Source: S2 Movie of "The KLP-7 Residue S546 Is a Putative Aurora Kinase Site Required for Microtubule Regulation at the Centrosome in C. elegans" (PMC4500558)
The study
The authors examine KLP-7, the C. elegans member of the kinesin-13 family of microtubule-depolymerizing enzymes, in meiosis and the first mitosis of the embryo, and test how Aurora kinases might regulate it.

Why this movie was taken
It is part of the description of the klp-7(tm2143) deletion mutant; S1 Movie is the wild-type counterpart. One-cell embryos were filmed in utero, inside worms immobilized with tetramisole, during the female meiotic divisions (meiosis I and II). GFP::tubulin (green) marks microtubules; mCherry::histone (red here) marks chromosomes. Spinning disk confocal, 60x silicone oil objective, single panel; three planes 1 µm apart were taken at each time point. The printed clock is min:sec relative to the start of meiosis I anaphase and runs from -08:15 to 25:18 over 135 frames, about 15 s per frame (the methods say 20 s). Neighbouring parts of the worm may also be in view. No scale bar is given.

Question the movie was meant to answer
How do microtubules and chromosomes behave, in the spindle and elsewhere in the cell, during the female meiotic divisions of a klp-7(tm2143) embryo?

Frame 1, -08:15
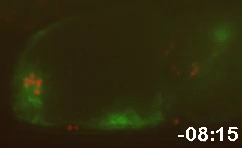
The system is a fertilized C. elegans oocyte completing female meiosis inside the mother. Normally, six paired homologous chromosomes (bivalents) gather a spindle without centrosomes. Microtubules assemble around chromatin and are sorted into two poles beside the anterior cortex, and two highly asymmetric divisions then discard chromosomes into polar bodies. The sperm chromatin waits apart, usually at the far end. Kinesin-13 enzymes strip tubulin from microtubule ends, so this deletion asks what KLP-7 normally restrains, both in the spindle and elsewhere in the cell.

Eight minutes before anaphase I, the oocyte appears to be still assembling its spindle. mCherry::histone marks about five or six compact bodies in a loose cluster near one end, probably the bivalents, not yet aligned on a plate. GFP::tubulin forms a haze around them and a denser band on one side, with no clear two-poled spindle.

Microtubules are also abundant away from the chromosomes: tubulin lines the cortex and forms a large, bright mass along one side, with no chromatin in it. That would fit unchecked cortical polymerization without KLP-7, but one frame cannot exclude out-of-focus or neighbouring material. The histone spots outside this cell probably belong to sperm, maternal cells or an adjacent oocyte or embryo.

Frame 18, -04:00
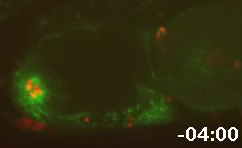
The oocyte is concentrating microtubules around its bivalents, moving from a loose network toward a compact spindle. Tubulin first thickens as a tangled mesh, mostly to one side of the chromosomes. By -04:00 it is brightest against the chromatin, while a splayed tail of bundles still reaches toward the cortex. The bivalents, some visibly two-lobed, draw into a tighter cluster, probably as motors and crosslinkers gather the microtubules. Bright tubulin patches flank the chromosomes, but no two clean poles are resolved. Other work found extra poles in oocytes lacking KLP-7; this frame cannot settle the pole number.

The distant tubulin mass persists, shifts toward the opposite end and resolves into filaments and patches along the cell edge. This makes out-of-focus or neighbouring material less likely than cortical microtubules in this cell, probably favoured by the loss of depolymerase. The focus also changed, so brightness differences are uncertain. The round neighbour, with a tubulin aster beside its nucleus, is probably an older embryo.

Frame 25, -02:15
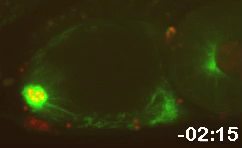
The oocyte has drawn its spindle microtubules into a dense, sharply bounded body around the bivalents. The surrounding mesh and cortical tail thin progressively while tubulin builds up against the chromosomes, most clearly after -03:15. Crosslinking and motor-driven gathering plus assembly near chromatin would explain this; losing KLP-7 evidently does not prevent compaction. The bivalents remain clustered, without a clear plate or separation. The rounded spindle shows no two distinct poles, but an end-on view could hide them, so pole number stays open.

Compaction is incomplete at the edges: fine fibres fan into the cytoplasm, and by -02:15 one long bundle runs from the spindle toward the cortex. Such long fibres would fit reduced depolymerization, as would the persistent cortical network, whose distant mass is now gathered into thicker, arched bundles.

In the older neighbour, tubulin brightens sharply beside the nucleus, probably at centrosomes preparing for mitosis, though a focus change may contribute.

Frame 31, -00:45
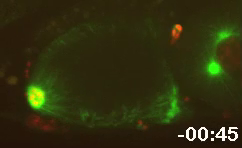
The oocyte spindle tightens further against the cortex in the last minutes before anaphase. The dense GFP::tubulin body shrinks, mainly in the direction away from the cortex, while the bivalents stay packed inside as separate spots. In wild type, the meiotic spindle shortens and rotates just before anaphase under APC/C control with help from dynein; this compaction may be the same step, but without resolved poles neither rotation nor bipolarity can be judged.

The single long bundle gives way to a broad fan of fibres reaching into the cytoplasm. At the opposite end, the arched mass flattens by about -01:30 into a narrow, dense band along the cell edge. Cortical microtubules therefore reorganize but persist, as expected if KLP-7 normally limits them.

The older neighbour now shows two centrosomes separating around its intact nucleus, confirming the earlier guess. Dynein at the nuclear envelope probably drives this, though the abrupt brightening at -02:00 may be partly focal.

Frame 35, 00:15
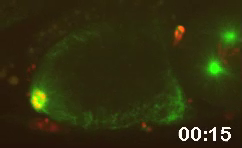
The oocyte enters anaphase I: the clock's zero falls in this interval, although the chromosomes have not yet visibly moved apart into two sets. The spindle keeps shrinking and its GFP::tubulin dims relative to the histone. By 00:15 the bivalent spots lie mostly around the rim, with tubulin between them. This could be early separation or a plate seen end-on, so pole number stays unresolved. In wild type, APC/C activation lets separase cut the cohesin joining homologs as spindle microtubules are lost; probably the same is beginning here without KLP-7.

The fibre fan fades to a diffuse haze, while the dense cortical band at the opposite end loosens into a wider mesh. The cortical microtubules are therefore rearranging rather than disappearing, and the mutant's network persists into anaphase.

In the older neighbour, chromatin resolves into condensed threads between two rounded asters and the sharp nuclear outline is lost, probably marking nuclear envelope breakdown and entry into prometaphase.

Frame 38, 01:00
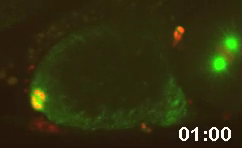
The oocyte's chromosomes now start to part in anaphase I: the histone spots that ringed the spindle gather into two uneven groups by 00:45 to 01:00, with GFP::tubulin filling the cleft between them. In wild type, microtubules also come to lie between the separating sets and help push them apart, so this step probably starts without KLP-7. The groups lie roughly side by side along the cortex rather than stacked away from it. That could reflect incomplete rotation, tilt or more than two sets, so pole number remains unresolved.

The cortical network thins without vanishing. The dense band at the far end dims and breaks into patches, and the fibres elsewhere blur into a finer haze, suggesting that other depolymerizing activities still operate in the mutant.

The older neighbour's two centrosomes brighten and draw closer as its chromosomes gather between them, consistent with prometaphase. Kinetochore attachments probably pull the poles inward, though tilt may exaggerate the approach.

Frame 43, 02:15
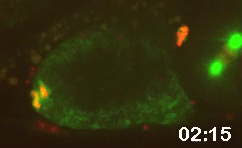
The oocyte carries its chromosomes through anaphase I, and the axis of separation turns inward. The cleft barely changes until about 01:30. Then one histone mass shifts inward while the rest stays at the membrane, leaving a clear gap by 02:00; the line joining the two sets swings from mostly along the cortex to oblique, by roughly 20 degrees. The spindle or the set may be rotating, leaving an inner set to keep and an outer set for the polar body. The cortical mass looks two-lobed, so a third group remains possible. GFP::tubulin fades over the chromosomes but persists beside and between them, probably pushing the sets apart.

The mutant's cortical network spreads from a compact patch at the far end into a broad mesh along one side, so it is redistributing rather than clearing.

In the older neighbour, the centrosomes draw apart by more than half from 01:30. This could be anaphase, but it comes barely a minute after apparent nuclear envelope breakdown and no split chromatin is resolved. Premature stretching by astral pulling, possibly enhanced without KLP-7, is equally plausible.

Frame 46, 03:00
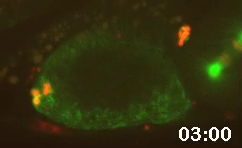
The oocyte is still moving its two chromosome sets apart in anaphase I. The inner set shifts a little further into the cytoplasm while the outer set stays against the cortex, so the gap widens, mostly by 02:45. GFP::tubulin fades over the inner chromosomes, but a weak mesh persists beside them. Loss of KLP-7 therefore does not stop segregation or the thinning of the spindle here. The outer set remains two-lobed, and a faint histone spot below the inner set could be a lagging chromosome or material from another plane.

The cortical microtubules keep their broad, mottled mesh along one side, and fibres at the far end appear briefly sharper at 02:45. The network is remodelling without net clearance.

The older neighbour is in mitotic anaphase: its blurred chromatin splits into two masses, each following a centrosome. This makes anaphase, rather than premature stretching, the better reading of the pole separation from 01:30, and nuclear envelope breakdown was probably earlier than I judged.

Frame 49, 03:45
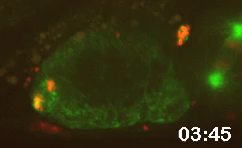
The oocyte pulls its chromosome sets decisively apart in anaphase I: the inner set moves further into the cytoplasm as the cortical set slides along the membrane, widening the spacing between them by about two-thirds, mostly after 03:15. GFP::tubulin persists between and beside them as strands, consistent with microtubules pushing the sets apart; segregation continues without KLP-7. The faint spot below the inner set sharpens at 03:15, then lies against the cortical set, suggesting a straggling chromosome joining it, although focus could mimic this. The cortical set becomes more compact, weakening the case for a third group. No polar-body furrow is resolved.

At 03:30, the far cortex develops a notch that by 03:45 continues inward as a thin line through the still-abundant tubulin mesh. This is probably a membrane infolding: wild-type oocytes make a few furrows away from the spindle during meiosis I as the actomyosin cortex contracts [PMC7571700]. A microtubule bundle could contribute to the line.

The older neighbour elongates its anaphase spindle further as both chromatin masses follow their centrosomes, probably through astral pulling.

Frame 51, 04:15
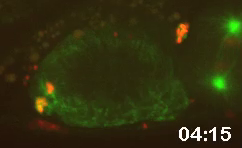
The oocyte is in late anaphase I, and its outward chromosome movement has stalled just as a first sign of polar-body furrowing appears. From 04:00 a shallow notch indents the cell edge beside the cortical histone set, where no such notch was resolved during the main separation. The gap between the two sets narrows slightly as both shift along the cortex, probably through tilt or cortical movement during polar-body formation rather than true rejoining. The cortical set broadens and looks lobed again, so its compaction at 03:45 did not rule out a third group. GFP::tubulin strands remain beside and between the sets, so spindle microtubules are not yet cleared.

The far cortical notch becomes shallow and its inward line fades from 04:00. Such rapid reversal favours a transient actomyosin furrow, although focus could also hide the line. The adjacent cortical microtubules persist as coarser, branching bundles by 04:15, still consistent with weak depolymerization without KLP-7.

The older neighbour lengthens its anaphase spindle only modestly, so its fast phase is probably ending. Faint microtubules bow between the centrosomes, with separated chromatin just inside each pole.

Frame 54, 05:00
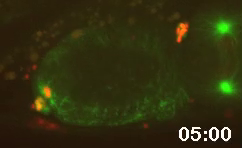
The oocyte keeps its two chromosome sets apart, but late anaphase I still produces no further outward movement. The gap shrinks again by roughly a fifth as the inner set settles back toward the cortical one, so tilt or cortical deformation remains likelier than rejoining. The notch beside the cortical set persists through 05:00, so the set sits in a low bulge of the cell edge: a polar-body furrow has probably begun, but it does not deepen or close. GFP::tubulin strands persist beside and between the sets, with a tuft beside the inner one, so spindle disassembly is incomplete. A small histone spot appears just outside the cortical set from 04:45. It is most likely one of the sperm that dot the outside of this end of the cell, though a chromosome fragment is not excluded.

The mutant's cortical microtubules remodel quickly: coarse bundles thin, while a patch persists at the far end. Fibres along the opposite side fade, though focus may contribute.

The older neighbour's spindle has stopped lengthening and instead swings by about 15 to 20 degrees, while its chromatin becomes more diffuse, through decondensation or defocus. Unequal cortical pulling or chiral cortical flow, as known in the two-cell embryo's AB cell, could turn it.

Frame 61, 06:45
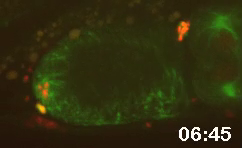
The oocyte pushes its cortical chromosomes out in a small bulge as it appears to finish meiosis I and begin rebuilding its spindle. The cortical histone set, overlapped by GFP::tubulin, condenses from about 05:45 into a dense body less than half its 04:15 area. By 06:30 this body stands proud of the cell outline with a notch on either side. It is probably a first polar body in the making, but its inner face still touches tubulin-rich cytoplasm and no sealed membrane is resolved. A dim histone lobe between the two sets disappears at the same time, so some chromosomes may have joined the retained set or left the focal plane.

The inner set loosens from about 06:00 into about four spots, probably the retained sister-chromatid pairs, some overlapping. Tubulin strands around it give way to a fan reaching into the cytoplasm, without resolved poles, consistent with renewed assembly around chromatin.

Cortical microtubules become more prominent at the far end, where near-parallel bundles appear, and filaments spread along the near cortex. Persistent polymer fits KLP-7 loss, though focus affects sharpness.

The older neighbour exits mitosis. Its centrosomal tubulin dims and spreads, mostly after 05:45, while chromatin expands into two faint, rounded nuclei, consistent with falling CDK1 activity, centrosome disassembly and chromatin decondensation.

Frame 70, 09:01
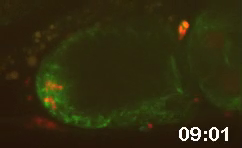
The oocyte takes its first polar body back in and builds meiosis II microtubules around both chromosome sets. The histone body still bulges from the cell, notched on both sides, until 08:01. From 08:16 the notches smooth out and tubulin-rich cytoplasm surrounds the body on more of its edge. Its chromosomes elongate by 08:16 and loosen into several spots by 09:01, now inside the cell outline. The furrow therefore probably began, failed to seal and regressed. In oocytes lacking another spindle kinesin, KLP-18, polar-body furrows can likewise pinch together, then regress and release chromosomes into the cytoplasm [PMC7571700]. A body rolling over the cell could look similar, since no membrane marker is present.

The retained chromosomes change from a cluster into a short row pointing inward by 08:46, with tubulin on both flanks and between the sets. This could be a metaphase II-like plate, but no clear poles are resolved, and one shared or two separate spindles remain possible.

Cortical bundles at the far end thin to one long strand, while polymer stays dense near the chromosomes, so cortical microtubules are remodelling again.

The older neighbour's asters fade further, consistent with interphase.

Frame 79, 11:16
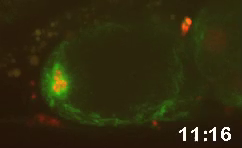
The oocyte brings both chromosome sets into one shared meiosis II spindle, strong evidence that the first polar body was not expelled. The cortical and retained sets meet by 09:16 to 09:46, then mix into a single cluster that resolves into roughly eight or more spots by 10:46. Wild-type meiosis II would hold six sister pairs, so this excess fits retention of both sets, and two separate spindles now look unlikely.

GFP::tubulin gathers around the whole cluster from 09:46, first as a loose mesh with splayed fibres, then by 11:16 as a dense, sharply bounded body. This repeats the compaction seen before anaphase I, so microtubule crosslinking and motor-driven gathering probably still work without KLP-7. One end tapers along the cortex, but the chromosomes form no plate and pole number stays unresolved.

The cortical network persists as the spindle condenses: the far-end strand gives way to finer fibres, while long, overlapping bundles line one side. The older neighbour remains in interphase.

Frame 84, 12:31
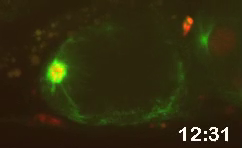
The oocyte completes the compaction of its shared meiosis II spindle. The elongated GFP::tubulin body loses its tapering end and loose fringe, mostly by 12:01, and rounds up while tubulin intensifies over the chromosomes. The histone spots change from a straggling row-and-cluster into one tight group with no plate. Motors and crosslinkers have probably gathered all the chromosomes of both sets into one microtubule mass, so the failed first expulsion does not block spindle assembly. No poles are resolved, and an end-on view remains possible.

From 12:16 a long, straight bundle links the spindle to the cortical network, much like the one seen two minutes before anaphase I. Long fibres here again fit weak depolymerization without KLP-7. The mesh near the spindle clears, perhaps as its microtubules are drawn in or lose tubulin to the spindle, while bundles persist along the side and far end.

In the older neighbour, an aster brightens steadily beside the rounded nucleus from 11:46, probably a centrosome maturing for the next mitosis.

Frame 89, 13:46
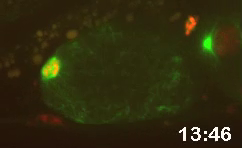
The oocyte presses its shared meiosis II spindle against the cortex and seems to enter anaphase II. The GFP::tubulin body loses its spiky fringe by about 13:01, shrinks and flattens along the membrane, and its tubulin then dims relative to histone. From 13:16 the chromosomes sort into two groups, one nearer the cortex and one inward; by 13:46 tubulin fills the cleft between them. This repeats the opening of anaphase I, so APC/C activation and separase cleavage of the remaining cohesin are probably under way despite the extra chromosomes. The gap is still small, and pole number remains unresolved.

The long bundle splits into finer strands from 13:01 and fades, while the cortical bundles break up into a dim, scattered mesh over more of the cell. At the same time an even tubulin haze begins to fill the previously dark cell centre, as if polymer were returning to soluble tubulin, though a change of focal plane could mimic this. Anaphase I brought only a brief dip before the network spread, so this loss looks specific to meiosis II and shows that something other than KLP-7 can clear these microtubules.

The older neighbour's aster grows much brighter beside a still-rounded nucleus, supporting centrosome maturation before mitosis.

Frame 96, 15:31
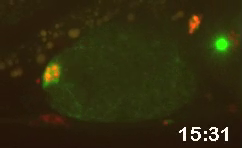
The oocyte is still at, or only just entering, anaphase II: its chromosomes show more clearly as two roughly parallel groups by 15:31, one cortical and one inward, with GFP::tubulin between them, but the gap barely widens. Anaphase I opened much further over a similar time, so my 13:46 call may have been early, or the extra chromosomes or tilt may slow or hide separation. Tubulin dims further around the chromosomes and trails along the membrane to one side. A small histone spot just outside the cortex is most likely one of the sperm around this end of the cell.

The cortical network shrinks strongly. Far-end bundles are still sharp at 14:01 but mostly lost by 14:46, leaving haze and a few fine fibres near the spindle; away from the spindle, fibrous tubulin falls by more than half between 13:46 and 15:31. The network is therefore being dismantled in meiosis II without KLP-7, though focus may contribute.

The older neighbour apparently breaks down its nuclear envelope around 14:46 to 15:16: its rounded nucleus gives way to clumped chromatin, and the aster, previously flattened against it, becomes round and brighter.

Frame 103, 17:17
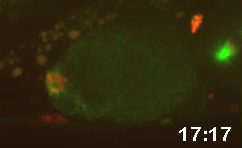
The oocyte seems to be leaving meiosis II without pulling its two chromosome groups apart. The parallel rows of compact histone spots persist until about 16:01, then blur from 16:16 and loosen into a dimmer, irregular ring by 17:17, roughly as wide as the cleft and both groups together. The chromosomes are probably starting to decondense as CDK1 activity falls, although defocus or a tilted spindle could mimic this. The opening I called anaphase II at 13:46 therefore has not become a clear segregation. GFP::tubulin fades over the chromosomes, and no furrow or expelled set is resolved.

Cortical microtubules regrow locally beside the spindle: a patch from 16:16 becomes a bundle by 16:46 and persists, while most of the cell keeps only haze. Meiotic exit may again favour polymer.

The older neighbour aligns chromatin into a bar beside its centrosome by 15:46 to 16:01, fitting metaphase. By 17:02 the centrosome is stretched, with chromatin close behind, probably in anaphase as cortical pulling reshapes it; the dip at 16:46 is probably focal.

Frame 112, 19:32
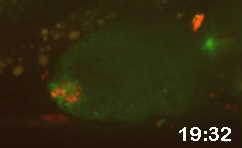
The oocyte stretches its single chromosome mass inward, so meiosis II may be ending with a late, weak separation. The histone ring lengthens by about a third, mostly after 18:02. By 18:47 to 19:32 it shows a small, bright clump at the cortex joined to a larger, looser inner group. Away from the spindle the cell edge dents briefly at 17:32 to 18:02, much as a far notch formed in anaphase I, so the cortex may be contracting for a second anaphase. With no clear gap, furrow beside the chromosomes or expelled set, the stretching could be feeble anaphase II, an unresolved bridge, or a tilted mass decondensing unevenly. The inner group would probably keep too many chromosomes. GFP::tubulin persists between and around both groups.

The bundle beside the spindle, which I took for meiotic-exit regrowth, is lost by about 18:02; short filaments later thicken along the adjacent cortex. Cortical polymer is still turning over without KLP-7.

In the older neighbour, the stretched centrosome rounds by 17:47 and dims from 18:32, probably through centrosome disassembly, though focal drift also fits. Chromatin fades and falls slightly further behind the centrosome, with faint fibres between them, so my anaphase timing remains uncertain.

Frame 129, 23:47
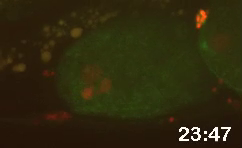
The oocyte exits meiosis II by packaging its retained chromosomes into several maternal pronuclei instead of one. Through 21:17 a histone bar still links the cortical clump to the inner chromosomes, while part of the inner group expands into a large, faint rounded body. By 21:47 the clump is a hollow ring beside a separate crescent, and by 23:02 three rounded bodies lie inside the cytoplasm. Nuclear envelopes probably formed around scattered chromosome groups as CDK1 activity fell; the largest, dimmest nucleus is probably the most decondensed. With no expelled set resolved, the second polar-body extrusion also seems to have failed, and the late stretching at 19:32 did not become a clean anaphase II.

GFP::tubulin shrinks to a cortical patch, forms a brief bundle under the ring at 21:47, then disperses as the nuclei move inward. Spindle disassembly therefore proceeds without KLP-7, while faint cortical filaments remain.

The older neighbour's aster rebrightens at 20:17, so its earlier dimming was partly focal, then fades as a faint nucleus appears, consistent with mitotic exit.

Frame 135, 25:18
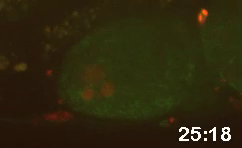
The oocyte ends the movie with its maternal chromosomes still divided among three pronuclei that are converging on a similar stage of decondensation. The smallest, brightest nucleus loses signal steadily from 23:47. Its near-disappearance by 25:03 is partly focal, because at 25:18 it returns as the brightest of the three, now only modestly brighter than the middle one and at roughly half its 23:17 level. All three are smooth and rounded, as expected if chromatin is unpacking inside nuclear envelopes. They stay clustered without fusing, so meiotic exit proceeds despite the failed expulsions. A small histone spot newly seen outside the cortex at the same focus jump is most likely a sperm and cannot be taken as a late polar body.

No spindle remains. GFP::tubulin is mostly an even haze with a sparse cortical mesh, short filaments around 24:48 and a reticulated patch toward the far end at 25:18, far less than the network of meiosis I. Some polymer persists, but the dense cortical bundles have not returned. No sperm asters or pronuclear migration are resolved.

The older neighbour's nucleus becomes clearer until 25:03, supporting its return to interphase; its disappearance at 25:18 is focal.

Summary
The oocyte gathers microtubules around its chromosomes without centrosomes, then should segregate and discard chromosomes twice. Here it completes the cycle of spindle assembly and loss twice, but apparently keeps everything. From -08:15 to -00:45 a loose GFP::tubulin network condenses around the bivalents. In anaphase I two histone sets part, from 01:00 to 03:45, with tubulin between them, then stall. A furrow-like notch appears beside the outer set at 04:00, and by 06:30 that set sits in a bulge of the cell edge, probably a first polar body. The bulge lasts until 08:01, then flattens and its chromosomes re-enter: by 09:46 the sets meet, and by 11:16 one meiosis II spindle encloses both. That spindle compacts against the cortex by 12:31. Its chromosomes form two close groups at 13:46, which blur by 17:17 and stretch only weakly by 19:32. By 23:02 three nuclei lie inside the cytoplasm, probably all maternal, and they persist at 25:18. Meanwhile cortical microtubules form patches, bundles and meshes. They redistribute through anaphase I and are largely lost only from 13:16 to 15:31. The older neighbour divides mitotically at about 02:15 and probably again near 17:00.

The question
The movie answers much of it. Without KLP-7, microtubules still gather into a dense spindle twice (-00:45, 12:31) and later disperse. Chromosomes separate in anaphase I (01:00 to 03:45), and a polar body probably starts but regresses (04:00 to 08:16). The sets mix (09:46 to 11:16), barely separate in meiosis II (13:46 to 19:32) and end in several nuclei (23:02, 25:18). Elsewhere, conspicuous cortical microtubules include a large mass at -08:15, a mesh at 01:00 and 05:00, and bundles until 13:46. The wild-type S1 Movie shows only faint cortical texture, two chromosome plates with a bright central spindle at 02:14, a first polar body still outside at 11:47, and one maternal pronucleus by 24:03. Pole number is never resolved here. One embryo of each genotype and no membrane marker cannot show how often this happens or whether excess cortical polymer causes the failed expulsions.

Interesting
1. Cortical microtubules outlast anaphase I but not meiosis II. Fibrous signal dips slightly near 01:00, spreads and peaks around 02:30 to 04:00, then away from the spindle falls about fourfold between 12:20 and 15:20, as an even haze fills the cell centre. A factor other than KLP-7 may dismantle the network at that stage. Moderate confidence, because focus drifts. Measure whole-cortex polymer in deeper stacks, tracking EBP-2 comets in mutant and wild type.

2. The first polar body may form and then be reabsorbed, rather than never forming. The bulge is flanked by notches for about a minute and a half (06:30 to 08:01), and its chromosomes join the next spindle, which could explain the extra chromosomes and the three unequal nuclei. Fairly confident about the bulge and its loss, less about a true furrow. Film a membrane marker with myosin, and label sperm chromatin to confirm that all three nuclei are maternal.

3. A bright, compact, lobed histone body persists beside the older neighbour, at the end facing this oocyte, where the wild-type neighbour carries its polar body. At its sharpest it covers roughly twice the area of that wild-type body, scaled to oocyte length. It may be two polar bodies together or one with extra chromosomes, suggesting that expulsion without KLP-7 fails only sometimes. Low confidence. A membrane marker and scoring many mutant embryos would test this.

